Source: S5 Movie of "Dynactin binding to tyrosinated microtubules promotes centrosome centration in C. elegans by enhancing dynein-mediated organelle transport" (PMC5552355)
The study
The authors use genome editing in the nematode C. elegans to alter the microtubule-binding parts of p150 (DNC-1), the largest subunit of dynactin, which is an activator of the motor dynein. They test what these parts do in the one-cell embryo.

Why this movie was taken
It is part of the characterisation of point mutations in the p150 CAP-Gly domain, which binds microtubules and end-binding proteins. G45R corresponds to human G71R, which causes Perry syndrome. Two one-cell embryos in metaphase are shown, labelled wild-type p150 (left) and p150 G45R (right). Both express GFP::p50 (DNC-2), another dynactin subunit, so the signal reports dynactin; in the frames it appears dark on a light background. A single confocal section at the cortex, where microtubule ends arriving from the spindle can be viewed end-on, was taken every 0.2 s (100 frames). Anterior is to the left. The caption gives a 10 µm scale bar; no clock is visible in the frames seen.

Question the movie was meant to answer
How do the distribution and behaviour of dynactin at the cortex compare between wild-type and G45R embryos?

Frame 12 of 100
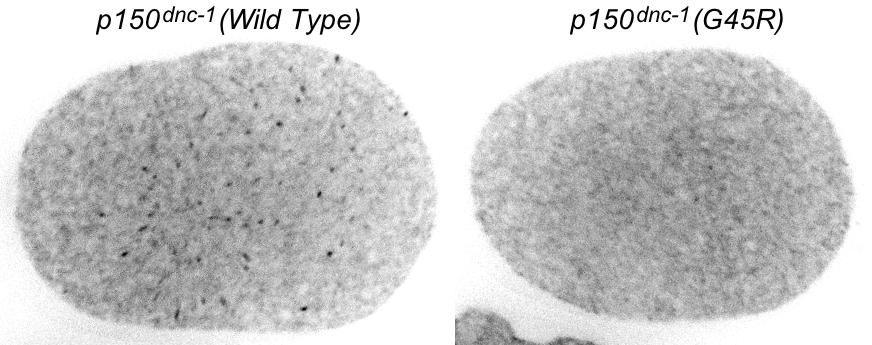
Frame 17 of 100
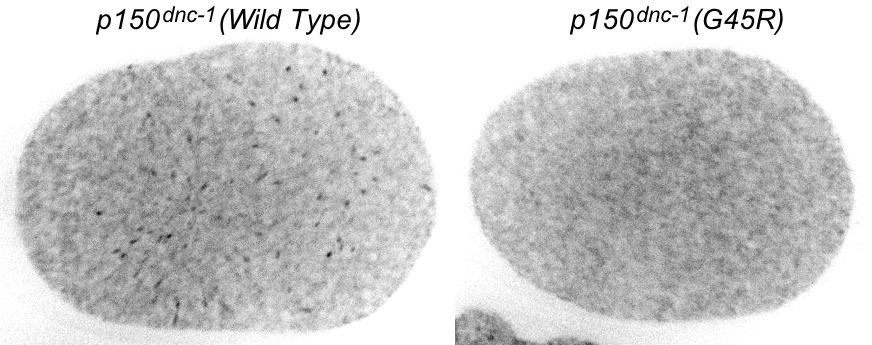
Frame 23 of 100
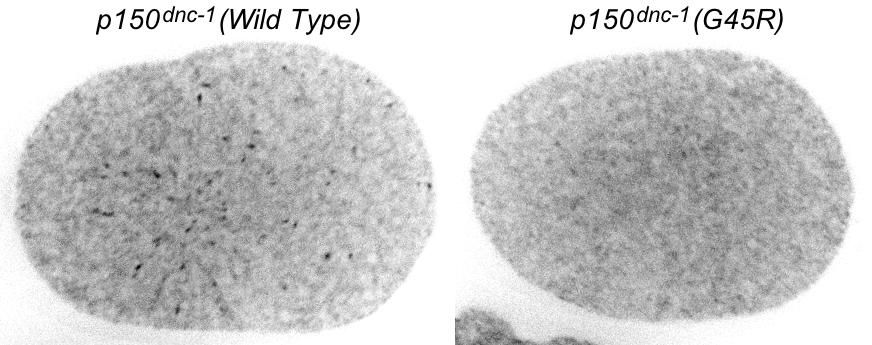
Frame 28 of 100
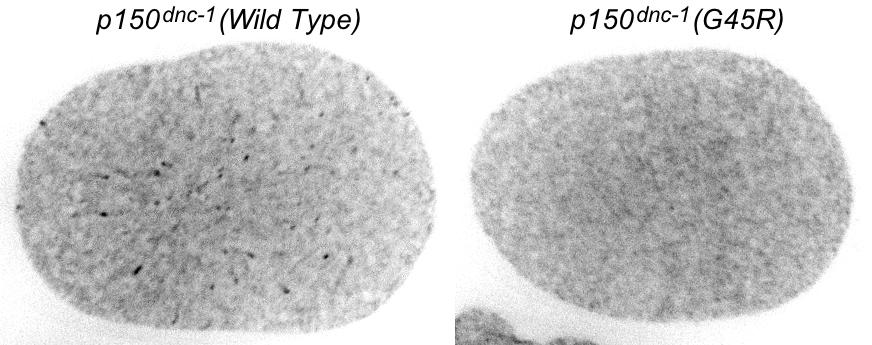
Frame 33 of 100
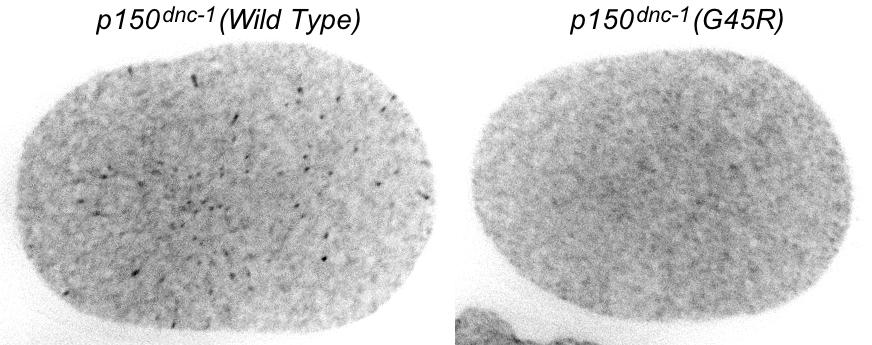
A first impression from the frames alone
One radial path is occupied by dynactin for about 6 s clearly, and perhaps about 14 s, far longer than single contacts last. Seen: foci, short streaks and beaded rows keep reappearing on almost the same line. It is a continuous beaded path from about frame 34 to 66. Isolated signals sit on or close to the same line from about frame 9 and until about frame 80. Lateral scatter looks like a few tenths of a micron, judged by eye and scaled to an embryo just under 50 µm long. My notes recorded the row at frames 49-66 but missed how long the path is reused. Established: astral microtubules turn over in seconds, and most foci here last about 2 s. Inference: a long-lived microtubule or small bundle may lie along the cortex and guide successive ends, or dynactin may bind along its lattice. Rescue and regrowth of one microtubule on the same route would look similar.

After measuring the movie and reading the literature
Many dynactin spots share one cortical path
In one normal worm embryo, dynactin spots kept travelling outward along a single narrow path at the cell edge for nearly the whole 20-second movie, up to three at once, which suggests several aligned microtubules, although no microtubules were imaged.

The decisive test, imaging microtubules together with dynactin, cannot be run on these files, and the only other wild-type cortical movie did not show the path. What follows rests on one path in one embryo.

In that wild-type embryo a narrow radial path, from the anterior aster toward the anterior pole, carries dynactin far longer than a single contact lasts. The first reader's observation holds and is understated: signal is on the path in 98 of 100 frames, about 20 s, or 87% by a stricter measure. Early and late spots lie on the same line within about 0.2 µm, and drift is small.

The kymograph shows separate moving foci. Of 17 tracks, 15 go outward, and three foci are present together in frames 56-63. If each focus is a growing plus end, several microtubules must share the route, because each has one plus end. That argues against one microtubule regrowing, and rescue is described as rare in this cell. The identity of the foci is inferred from the paper's general finding. Several are slow, and a weak signal remains between them, so dynactin on the microtubule wall, or carried along it, is not excluded. "Small bundle" is the better half of the reader's interpretation; "one long-lived microtubule" is not shown.

Chance is unlikely but not gone. Sixteen tracks lie on this ray against at most 13 after shuffling angles (p=0.0025), but fragments of one comet may inflate the count. Occupancy is weaker: p=0.005-0.01, with some shuffles reaching 99-100 frames because the aster is dense. A pair test that excludes likely fragments gives 34 near-collinear pairs against 15.2 (p=0.002). Without this path the excess disappears (z 1.3), so reuse is not general.

Elsewhere the evidence is thin. S4 wild type has a few more collinear pairs than expected (6 vs 1.8, p=0.012), yet its segment occupancy (0.67) is no better than the F26L mutant (0.64). Centre-plane S3 shows no significant excess (p=0.08). The G45R panel has no such line (0.52), as expected where dynactin leaves the tips.

The passages and figures opened in the source report single-spot residency of 1.50 s and no reused path; other figures were not opened. The nearest opened paper reports that electron microscopy saw no astral bundles near the poles. What is left as new is one shared cortical path, needing many embryos and a tubulin channel.

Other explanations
1. Chance alignment in a dense aster. Against: 16 tracks vs at most 13 shuffled; 34 pairs vs 15.2. For: fragments inflate the count, occupancy nulls reached 99-100 frames, and without this path there is no excess. About 15%.
2. One microtubule rescued and regrowing. Against: three foci at once; rescue is called rare in zygote cytoplasm. Below 5% as the whole cause.
3. Dynactin bound along, or carried outward on, one or few persistent microtubules. For: signal between spots, slow foci; then three foci need not be three ends. Against: mostly outward, discrete foci. About 15% as the main cause, more as an addition.
4. Flat geometry: microtubules lie in the focal plane here, so ends stay visible longer. Probably contributes; does not explain the narrow lateral spread.
5. A fixed groove or gap between yolk granules channels growth. Not excluded; a cause of the shared route compatible with the best explanation.
6. Detector line, drift, static texture, compression. Excluded as the main cause: tilted path, drift at most 0.5 px, moving foci, top mutant occupancy 0.52.

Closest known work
Nearest opened: PMC13340844 (passages): tracks cortical microtubule contacts in the same zygote, says rescue is rare and that electron microscopy failed to reveal bundles in the spindle or in astral microtubules close to the poles. Left as new: successive and simultaneous dynactin foci on one cortical path for about 20 s, in one embryo.
PMC5552355 (source, opened in passages): same movie; single-spot residency, no shared path found.
PMC5437269 (passages): tomography and EBP-2 speeds; no astral bundles in the passages read.
PMC2924899 (passages): cortical pulling sites; no shared paths in the passages read.
PMC8284659 (abstract only): EB1 and microtubule bundles in axons, the known kind in another cell.

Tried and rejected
1. Angle-time persistence in the centre plane looked like long-lived fibres, but the G45R panel gave the same correlation (0.40 vs 0.36 at 8 s), so it reports static texture.
2. The first occupancy shuffle was saturated by static spots; redone without them.
3. An embryo-wide excess of collinear tracks (z 2.6 without the line) disappeared once likely fragments were excluded (z -0.5; z 1.3). Reuse is not shown to be general.
4. (330,250) is a static spot. The 102° ray carries four comets in about 9 s, not tested separately.

